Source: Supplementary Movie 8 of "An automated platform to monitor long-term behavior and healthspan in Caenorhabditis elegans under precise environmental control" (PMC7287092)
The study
The authors built HeALTH, an automated system that keeps single C. elegans in microfluidic chambers with controlled temperature and a constant flow of bacterial food, and films them repeatedly to follow behaviour and lifespan under different genotypes, food levels and temperatures.

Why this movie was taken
It is one of three examples (Movies 7-9, one worm each) at the lowest food level. A wild-type (N2) worm is alone in a circular chamber 1.5 mm across. Food was OD600 10 at 20 °C from L4 to Day 1 adult, then OD600 2.5 at 25 °C from Day 2. The food is E. coli HB101; the compound C22 prevents viable progeny. Monochrome images under red LED light, no fluorescent marker. Short clips (recorded for 10 s at 14 frames per second) are joined in order of age and shown at twice speed; printed labels give the age, from L4 to Day 26 Adult. Time jumps between clips; the exact intervals and flow state in each clip are not stated. No scale bar.

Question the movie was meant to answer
What do the worm's movement, posture and appearance look like at successive ages in this device at this food level?

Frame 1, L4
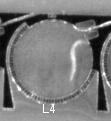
The system is one wild-type hermaphrodite, alone in a 1.5 mm chamber, whose nerves, muscles and gut will be followed from the last larval stage into old age. In C. elegans, cholinergic motor neurons contract body-wall muscle on one side while GABAergic neurons relax the opposite side. These alternating bends travel along a pressurised, cuticle-bound body and drive it forward or backward. The pharynx pumps in bacteria and the intestine absorbs them, fuelling growth, egg production and movement. C22 prevents viable progeny, so the founder should remain the only worm here.

The worm is now an L4 on the richer early diet (OD600 10, 20 °C). It will later be held at OD600 2.5 and 25 °C, so later changes will reflect age, scarce food and warmth together. Known work shows that ageing worms lose muscle structure and neuromuscular function; the movie asks how movement, posture and appearance change here.

The body is slender, tapered and evenly bright without any label, about 0.9 mm long along its curve, or three-fifths of the chamber's width. It holds one strong bend near the side channel and shallower ones along the rest, a posture consistent with working, graded muscle tone. One frame cannot show whether it is crawling or pausing, and head, gut and gonad are not resolved.

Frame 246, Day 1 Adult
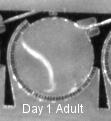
The worm has matured from L4 into a larger, vigorously moving young adult. Its L4 postures change repeatedly, settling the earlier uncertainty about pausing: the motor circuit is switching muscle contraction from side to side. The C- and shallow S-shaped bends resemble swimming, as expected in liquid, though these samples cannot give stroke rate.

The L4 stays near the side channel, whereas the Day 1 adult swims down to the lower wall and on to the opposite side within its clip, so its bends produce real displacement. The body has lengthened by about a fifth, from roughly 0.9 to 1.1 mm, consistent with intestinal uptake of abundant bacteria fuelling body growth and probably oocyte production. In C. elegans the final moult replaces the cuticle and growth continues afterwards, but the moult itself falls in the gap here.

New bright material lies along the lower wall. As the swimming worm reaches it, a thin, faint, flexible strand lifts off, bends in the worm's wake and is then swept along the wall. A limp strand moved this way is most likely shed cuticle, although stringy bacteria are possible. The fixed patches could be clumped bacteria or inviable eggs; none of this is evidence of viable offspring.

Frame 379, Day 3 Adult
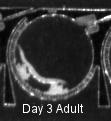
The worm is now in its reproductive prime and still has a working motor circuit, but it travels less. During the Day 2 clip its body makes tighter S-bends and its tail or head (unresolved) swings toward and away from a large deposit, while the worm stays on one side of the chamber. Food-associated dwelling, promoted by serotonin in other studies, could explain this; so could crowding or adhesion, though the worm does come free mid-clip.

That deposit covers about 0.2 mm², far too bulky for shed cuticle alone. Progeny production peaks on about Day 2 in other work (PMC8481778), and an area this size could hold roughly 150 eggs in one layer, so it is probably inviable eggs, clumped bacteria or both; individual eggs are not resolved. By Day 3 two smaller patches remain along the wall, so flow or the worm probably broke it up.

The surrounding fluid scatters much less light, consistent with the switch to dilute food, although flow state and exposure may contribute. On Day 3 the worm lies in one shallow curve against the patches; a single pose cannot show whether movement has declined.

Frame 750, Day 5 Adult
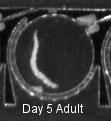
The worm's motor circuit still works past the reproductive peak, so its confinement on Days 2-3 was not lasting neuromuscular loss. On Day 3 it holds nearly the same pose for a while, then reverses its main bend while one end stays at a deposit. On Day 4 it is free and active through the whole clip: bends reverse repeatedly and the body sweeps from the side wall across to the upper chamber, as vigorously as on Day 1. Smaller deposits coincide with wider movement, which favours adhesion, crowding or local feeding as the earlier constraint.

The deposits shrink to two small lumps on Day 4 and one on Day 5. Egg output probably falls as self-sperm run out, while flow clears older material. C22 is known to impair eggshell integrity (PMC10544340), which could help eggs break down, but cleared bacterial clumps would look similar.

On Day 5 the worm first deepens and then opens its main bend, with one end swinging, before settling into a slow drift between similar curves; the motor circuit seems to pass from activity into a pause within seconds. The body is now about 1.3 mm long, roughly a fifth longer than on Day 1, so the adult kept growing with no obvious wasting on the dilute diet.

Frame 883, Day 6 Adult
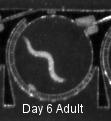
The worm is pausing, with its body-wall muscles holding a set posture rather than passing waves along the body. Through nearly all of the sampled Day 6 clip it keeps the same deep S, and only at the end does its narrower tip swing toward the nearby wall while the rest stays put. That local bend shows that at least this part of the motor circuit can still act. If the tip is the head, the movement could be foraging; head and tail remain unresolved.

The alternating bends are tighter than on Day 5 and resemble a crawling posture, which probably means contact with the chamber floor or roof. Sustained muscle tone could hold this shape, but so could passive friction after movement stops. Dwelling near food or a brief sleep-like bout are possible; other studies report adult sleep in microfluidic chambers. One short clip cannot establish age-related decline.

Body length is unchanged, and the deposit is slightly smaller, consistent with little new egg-laying.

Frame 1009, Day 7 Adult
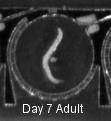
The worm's neuromuscular system is active again, mostly in one half of the body, so the Day 6 stillness was not lasting paralysis. The finely tapered end, probably the tail, swings across to reverse the local bend, then holds nearly still. Later the mid-body shifts sideways and the worm settles into a broader curve. The blunter end, probably the head, barely changes place, so these bends give little travel. Uneven muscle drive or drag from attached material could explain this, and neither proves ageing decline.

That material crosses the mid-body, projecting on both sides, then appears as a clump just clear of it. It shifts with the body, suggesting adhesion or a thin tether. The vulva lies mid-body, so expelled oocytes or inviable eggs are possible; separation argues against a fixed vulval protrusion. The wall deposit has gone, so this could equally be that debris picked up by the worm. Body size shows no clear loss.

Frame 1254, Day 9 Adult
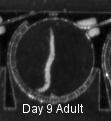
The worm can still reposition its whole body in mid-adulthood, but within each clip it now travels little. On Day 8 the S-bends deepen while the blunt end, probably the head, hooks further round and the tapered tail draws in. This looks like a short, slow forward crawl, with waves of muscle contraction passing along the body.

By Day 9 the worm has turned end for end, with the tail now pointing away from the lower wall. That turn happened between clips, so these two slow samples under-represent what its motor circuit can do. Within the clip the tail half swings and straightens, while the opposite end stays hooked near the wall. Local feeding, adhesion or a pause could explain this, as could early ageing of the motor system.

The mid-body clump is gone, so it was loosely attached material, not a lasting vulval protrusion. Length and girth remain broadly preserved, giving no clear sign of muscle wasting or starvation.

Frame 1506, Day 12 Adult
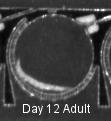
The worm's neuromuscular system still bends the rear half of the body on Day 10, then does little on Day 11. On Day 10 the finely tapered end, probably the tail, uncurls from a deep J-shaped hook until it reaches the side wall. Late in the clip the mid-body shifts about 0.13 mm away from the lower wall and the tail tip curls up again, while the blunter end moves by about a body width. This sequence fits successive muscle contractions, perhaps pushing against the wall, but it yields little travel.

On Day 11 the body is almost straight, with the tapered end toward the upper wall and the blunter end against the lower wall. Its middle and tapered half only rock sideways, by less than 0.1 mm, and return. Weak alternating contraction or pulses of flow could each do this. Straightening means opposing muscles are relaxed or evenly balanced, so low motor drive is likely. Adult worms asleep in microfluidic chambers are more curved than swimming ones (PMC6834590), so this straight pose is no special sign of sleep; early motor ageing or an ordinary pause fit as well.

By Day 12 the worm lies in one broad C following the wall. That new pose argues against lasting paralysis, although flow could have helped move it. Length and girth show no obvious loss.

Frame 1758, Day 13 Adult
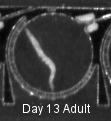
The worm's motor system still works at Day 13, though it acts slowly and mainly in one half of the body. Through the rest of the Day 12 clip the worm keeps its broad C beside the wall with only slight shifts, so that pose was mostly rest, perhaps with passive support from the wall.

By Day 13 it lies across open fluid, and the bend reverses along its length, so it was not stuck at the wall. The end near the lower wall uncurls from a sharp hook to a nearly straight line while the opposite end edges toward the upper wall. Local muscle contraction or relaxation probably drives this; if a weak wave is travelling along the body, it yields little displacement. Head and tail are too similar here to assign a crawling direction.

Slow, partial bending fits early neuromuscular decline at 25 °C, but also quiescence or energy saving on dilute food. Body length is preserved, with no clear wasting.

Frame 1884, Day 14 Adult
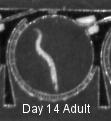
The worm's motor circuit is still producing ordered bending on Day 14, but slowly and with almost no travel. A bend forms near the finely tapered end close to the upper wall, which swings upward, pauses, then swings further. The bend deepens and shifts a short way into the body while the tip twice hooks in the opposite direction, and the older mid-body bend flattens. The other end edges only about 0.1 mm toward the lower wall as the body straightens.

This sequence of opposite bends suggests alternating muscle contraction in a short wave, and is harder to explain by flow pushing a limp body. A dim gap lies about 0.1 mm behind the lower tip, where the narrow pharynx would sit ahead of the light-scattering intestine, so that end is probably the head and the moving end the tail. The wave would then run from tail toward head, as in backward crawling, although the body does not actually back up.

Less than one full wave in a clip of about 10 s strengthens the case for slowing, although quiescence or little food could do the same. Body length remains preserved, with no clear wasting.

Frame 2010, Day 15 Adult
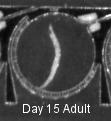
The worm's motor system is quiet on Day 15. The weak bending of Day 14 has given way to one broad, shallow C; during the clip the half nearer the lower wall slides sideways by only about 0.05 mm, and no wave passes along the body. A slide this small could be weak muscle action or flow. The dim gap that lay behind the lower tip on Day 14 now lies behind the upper tip, and a fine taper rests on the lower wall, so the worm probably turned end for end between clips. Stillness here therefore need not mean paralysis, though flow could have helped move it.

A shallow, nearly unchanging curve fits low motor-neuron drive, with muscle tone or wall contact holding the shape. Quiescence, energy saving on dilute food and ageing of the neuromuscular system all remain possible; pharyngeal pumping, which would help distinguish them, is not resolved.

A small bright point stays on the outer edge near mid-body. It could be the vulva or adhering material. Length and girth show no clear loss.

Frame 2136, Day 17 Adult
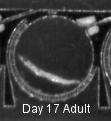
The worm's motor system remains quiet: on Day 16 the body keeps one bent pose through the clip, with no wave passing along it and no sweep at either end. The body bends beside the lower wall, and its finer end hooks the opposite way against the wall. Muscle tone, wall contact or friction could each hold this shape, so two still clips in a row fit low motor drive from ageing or quiescence.

By Day 17 the worm lies in a shallower curve across the lower chamber. Some movement between clips is likely, although flow could have shifted a weak body.

The body also looks patchier on Day 17, with bright grains and a small angular bulge on one edge. In other studies, old worms accumulate yolk and uterine oocyte masses while gut and gonad degenerate, so internal ageing is possible; adhering debris or changed exposure could look alike. Length and girth are roughly preserved, so there is still no clear wasting.

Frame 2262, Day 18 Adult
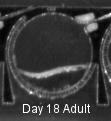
The motor system stays quiet through Day 17, but the worm can still take up a different posture between clips. It holds its shallow curve for the first half of that clip; then, within a few seconds, most of the body settles about 0.05 mm toward the lower wall and the curve deepens slightly. No bend travels along it, so this is a third successive clip without locomotion. The drift heads toward the wall where deposits collect, so flow carrying a slack body is as likely as weak muscle action. By Day 18 it lies in a shallow S across the lower chamber. The opposite bends could reflect opposing muscle activity, but contact with both walls or flow could also shape a weak body; one pose cannot separate these.

The bright mid-body grains and angular bulge stay in place along the body through Day 17, and similar features remain on Day 18. Loose debris is therefore less likely than material inside the ageing body or stuck to its cuticle, though the tissue is unresolved.

Fuzzy material has increased along the lower wall, probably bacterial or shed debris that this inactive worm no longer disturbs. Body length shows no clear loss.

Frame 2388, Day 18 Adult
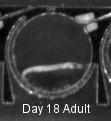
The worm's motor system is active again at Day 18, so the three quiet clips before it were not permanent paralysis. The shallow S first flattens until the body is almost straight and briefly holds there. Then the finely tapered end curls toward the lower wall, the hook deepens and spreads a short way into the body, and the opposite end draws back from its wall. The whole body therefore shifts a small fraction of its length, led by the curling end.

This order fits muscle contracting on one side near the leading end, with enough drive to pull the body along; steady flow on a limp worm would less easily produce such a delayed, sharp local bend. One partial bend in about 10 s still suggests weak, intermittent drive, probably from ageing.

A dim gap lies 0.1-0.2 mm behind the trailing tip and moves with it, as did the gap behind one tip on Days 14 and 15. A structure kept at the same distance from one end is probably the pharynx, though local tissue shrinkage remains possible. The trailing end would then be the head and this a slow, tail-first movement.

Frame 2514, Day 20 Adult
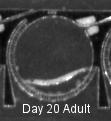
The motor system shows no clear active bend on Day 19. Over the clip the whole body sinks steadily toward the lower wall, by about 0.15 mm at mid-body and about half that near the blunter end, while the mid-body bend flattens. The finely tapered end, resting on the side wall, slides down with it, and no wave travels along the body. Flow carrying a slack body toward the wall where deposits collect fits this smooth motion; relaxing muscle or weak drive could contribute.

The dim gap behind one tip on Day 18 now lies behind the blunter tip on the opposite side of the chamber. If it is the pharynx, which lacks the intestine's light-scattering granules, the worm turned end for end between clips. That turn suggests some movement outside the sample, although flow could have helped.

By Day 20 the worm lies lower in a shallow curve. Bright mid-body grains persist, favouring internal or firmly attached material, while most wall deposit has cleared, through flow or body contact. Body length shows no obvious loss.

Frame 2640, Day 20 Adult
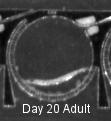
The worm's motor system is silent in this Day 20 sample: the body keeps its shallow, S-like curve throughout, with no travelling bend, no sweep at either end and no displacement. Even the slow flattening of the mid-body seen on Day 19 is absent. The simplest reading is very low motor-neuron drive, weakened muscle or both, with the curve held by residual tone or passively by cuticle stiffness and contact near the walls. A sleep-like bout or energy saving on dilute food remains possible, since stillness around Days 15-17 was followed by active bending on Day 18.

This clip alone cannot tell a resting worm from a dying or dead one, because pharyngeal pumping is not resolved and the worm is not prodded. A new posture made by ordered bending in a later clip would show that it is alive. The bright grains stay fixed along the body, and length and girth are unchanged, so there is no visible collapse or wasting.

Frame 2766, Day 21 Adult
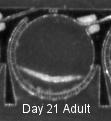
The worm's motor system remains silent within the sampled Day 21 clip: the body keeps one shallow C, with no travelling bend, sweeping end or displacement. Very low motor drive or weakened muscle fits a second successive still clip, although quiescence remains possible.

The worm did change pose between clips. On Day 20 its long, fine taper reached the side wall near the channel mouth; a similar taper now rests against the opposite wall, and the blunter end with a dimmer zone behind it lies on the other side. It therefore probably turned end for end, which would favour a living animal with intermittent movement. Flow could also have turned a limp body, however, and no ordered bend was seen.

The light scatter along the body is more even, with one bright point persisting on its lower edge; the change could reflect a roll about the long axis or altered internal contents. Length and girth show no clear collapse.

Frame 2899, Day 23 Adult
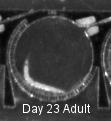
The motor system still acts weakly in very old age. On Day 22 the body holds one fixed bend for most of the clip, then the fine free end, away from the side wall, curls slightly toward the lower wall and stays curled while the rest stays put. A dim gap lies behind the other tip, beside the side wall, so the moving end is probably the tail. Muscle contraction near that tip is the likely cause, making a living worm more probable than the still clips of Days 20-21 could show, though flow might nudge a slack tip. In other studies, very old worms lose whole-body crawling while the head or tail can still twitch, which fits here.

The Day 21 shallow C had become a sharp bend by Day 22, beyond the sampled clip. By Day 23 the body has tilted but keeps a similar bend in much the same place. Persistent tone, stiff tissue carried passively or a fresh contraction could each explain this.

Bright grains along one edge are again distinct, so their Day 21 dimming was probably a roll or lighting difference rather than lost contents. Length shows no clear loss.

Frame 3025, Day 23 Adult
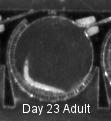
The worm's motor system is silent through the Day 23 clip: the bent body keeps its pose, with no travelling wave, no displacement and not even the tip curl seen on Day 22. Very low motor drive, failing muscle or both remain likely, though a quiescent bout cannot be excluded. The sharp bend persists while one end lies free in the fluid, so the side wall is not holding that half in place. Residual muscle tone, stiff tissue or friction against the chamber floor or roof probably holds it. The steady free tip also shows no sign of being pushed by flow, but the flow state is unknown, so this says little about the Day 22 curl.

A thin dark gap crosses the body just behind the dim free tip, recalling the darker zone of Days 18-19. If that zone is the pharynx, this end is the head; local tissue shrinkage could look similar. Without visible pumping, this clip cannot separate rest from death.

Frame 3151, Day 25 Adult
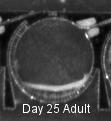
The worm's motor system stays silent through the Day 24 clip: one half of the body is straight and the other sharply bent, with no travelling wave, tip curl or displacement. Yet its tissue is not permanently locked. On Day 23 the sharp bend lay beside the dim end, probably the head; on Day 24 a similar dim end finishes the straight half, and the bend is nearer the opposite tip. If that end is the same, one bend relaxed and another formed between clips, which weakens the stiff-tissue explanation and makes a living worm with rare muscle activity likely. A roll with altered light scatter, or flow moving a slack body, remains possible.

By Day 25 the sharp bend has opened into a shallow C along the lower wall, fitting lower muscle tone or passive settling. A small fuzzy projection at the end away from the dim tip could be debris or a curled tip. Length shows no obvious loss, so severe motor decline still comes without visible collapse.

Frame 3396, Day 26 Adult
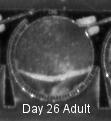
The worm's motor system remains silent in both clips: on Day 25, and again on Day 26, the body keeps one shallow C with no bend, tip sweep or displacement. Near-absent motor drive, failed muscle or death would all fit, because pumping is not visible and the worm is not prodded. Between clips it moved away from the lower wall with its curve little changed, so flow carrying a slack or stiff body is as plausible as weak crawling.

By Day 26 both ends taper toward opposite side walls and the body spans more of the chamber, which fits the Day 25 fuzzy projection having been a curled tip, though debris could have detached.

The fluid throughout the chamber now scatters more light, with granular haze densest on both sides of the mid-body and a fan reaching the lower wall. It is probably bacteria building up around an inactive worm; another worm at this food level (Movie 9) lies still in similar haze. Leakage from degenerating tissue is possible, but no rupture is seen. The outline is lumpier, perhaps from attached material or tissue decay, yet length is not reduced, so the body has not visibly collapsed.

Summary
In C. elegans, motor neurons bend the body by contracting body-wall muscle on one side while relaxing the other; bacterial food taken in through pharynx and gut fuels this and growth. This worm grew from about 0.9 mm as an L4 to 1.1 mm on Day 1 and 1.3 mm by Day 4. Repeated bends moved it across the chamber on Day 1 and, just as vigorously, on Day 4. A large deposit, probably inviable eggs or bacteria, stood on the wall on Day 2 and had mostly gone by Day 5. From Day 5 it mostly paused or bent locally, with a short, slow crawl on Day 8, tail-half bends on Day 10 and slow partial bends on Days 13-14. Days 11-12 and 15-17 were quiet, with only small rocking or drift. On Day 18 an ordered bend moved it slightly, probably tail first; on Day 19 it only sank toward the lower wall, and on Day 22 one tip curled. No movement appeared within the Day 20, 21 or 23-26 clips. The movie's caption says it runs to the end of the lifespan, but pumping was never resolved, so death cannot be dated.

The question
The movie answers this partly. Movement falls from travelling, repeated bends (L4, Day 1, Day 4), through slow or local bends (Days 6-14), to rare partial movements (Days 18-22) and none within the last clips. Posture is varied and often S-shaped early (Day 7), then usually one held curve (Days 15 and 26), though a sharp bend occurs on Days 22-24. Appearance changes from slender and even at L4, to thick and smooth at Day 7, to grainy at Day 20 and lumpy amid haze at Day 26. One worm and short clips cannot separate age from dilute food, the shift to 25 °C, or quiescence. C22 itself slows pumping and lengthens life in other work (PMC10544340), so it too may shape this time course.

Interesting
1. Movement failed long before body size: traced length stays near 1.2-1.45 mm from Day 4 to Day 26, with no steady loss. Neuromuscular function may decline before gross wasting, or the stiff cuticle may hide muscle loss. Confidence is moderate, because dim tips and wall contact blur the ends. Test by measuring length and volume alongside labelled muscle sarcomeres.

2. Stillness was reversible: after three quiet clips, an ordered bend appeared on Day 18, and one tip curled on Day 22. A single still clip is weak evidence of ageing, since another worm at this food level (Movie 9) lay almost still for most of its Day 1 clip and moved vigorously later. The ageing circuit may activate rarely, or the worm may be sleeping, as adults do in microfluidic chambers (PMC6834590). Confidence is high that the Day 18 bend was active, lower for Day 22 and for the cause. Test with light or vibration stimuli, motor-neuron and muscle calcium imaging, and sleep-defective mutants.

3. Bright grains were most distinct on Days 17 and 20, although weaker bright points already showed on Days 3 and 10. Late ones could be uterine oocyte masses (known in old worms, PMC5998035), yolk or degenerating gut, or adhering debris; early ones could include eggs. Confidence is low that they mark ageing. Test with high-magnification DIC, a vitellogenin reporter and germline-less worms.

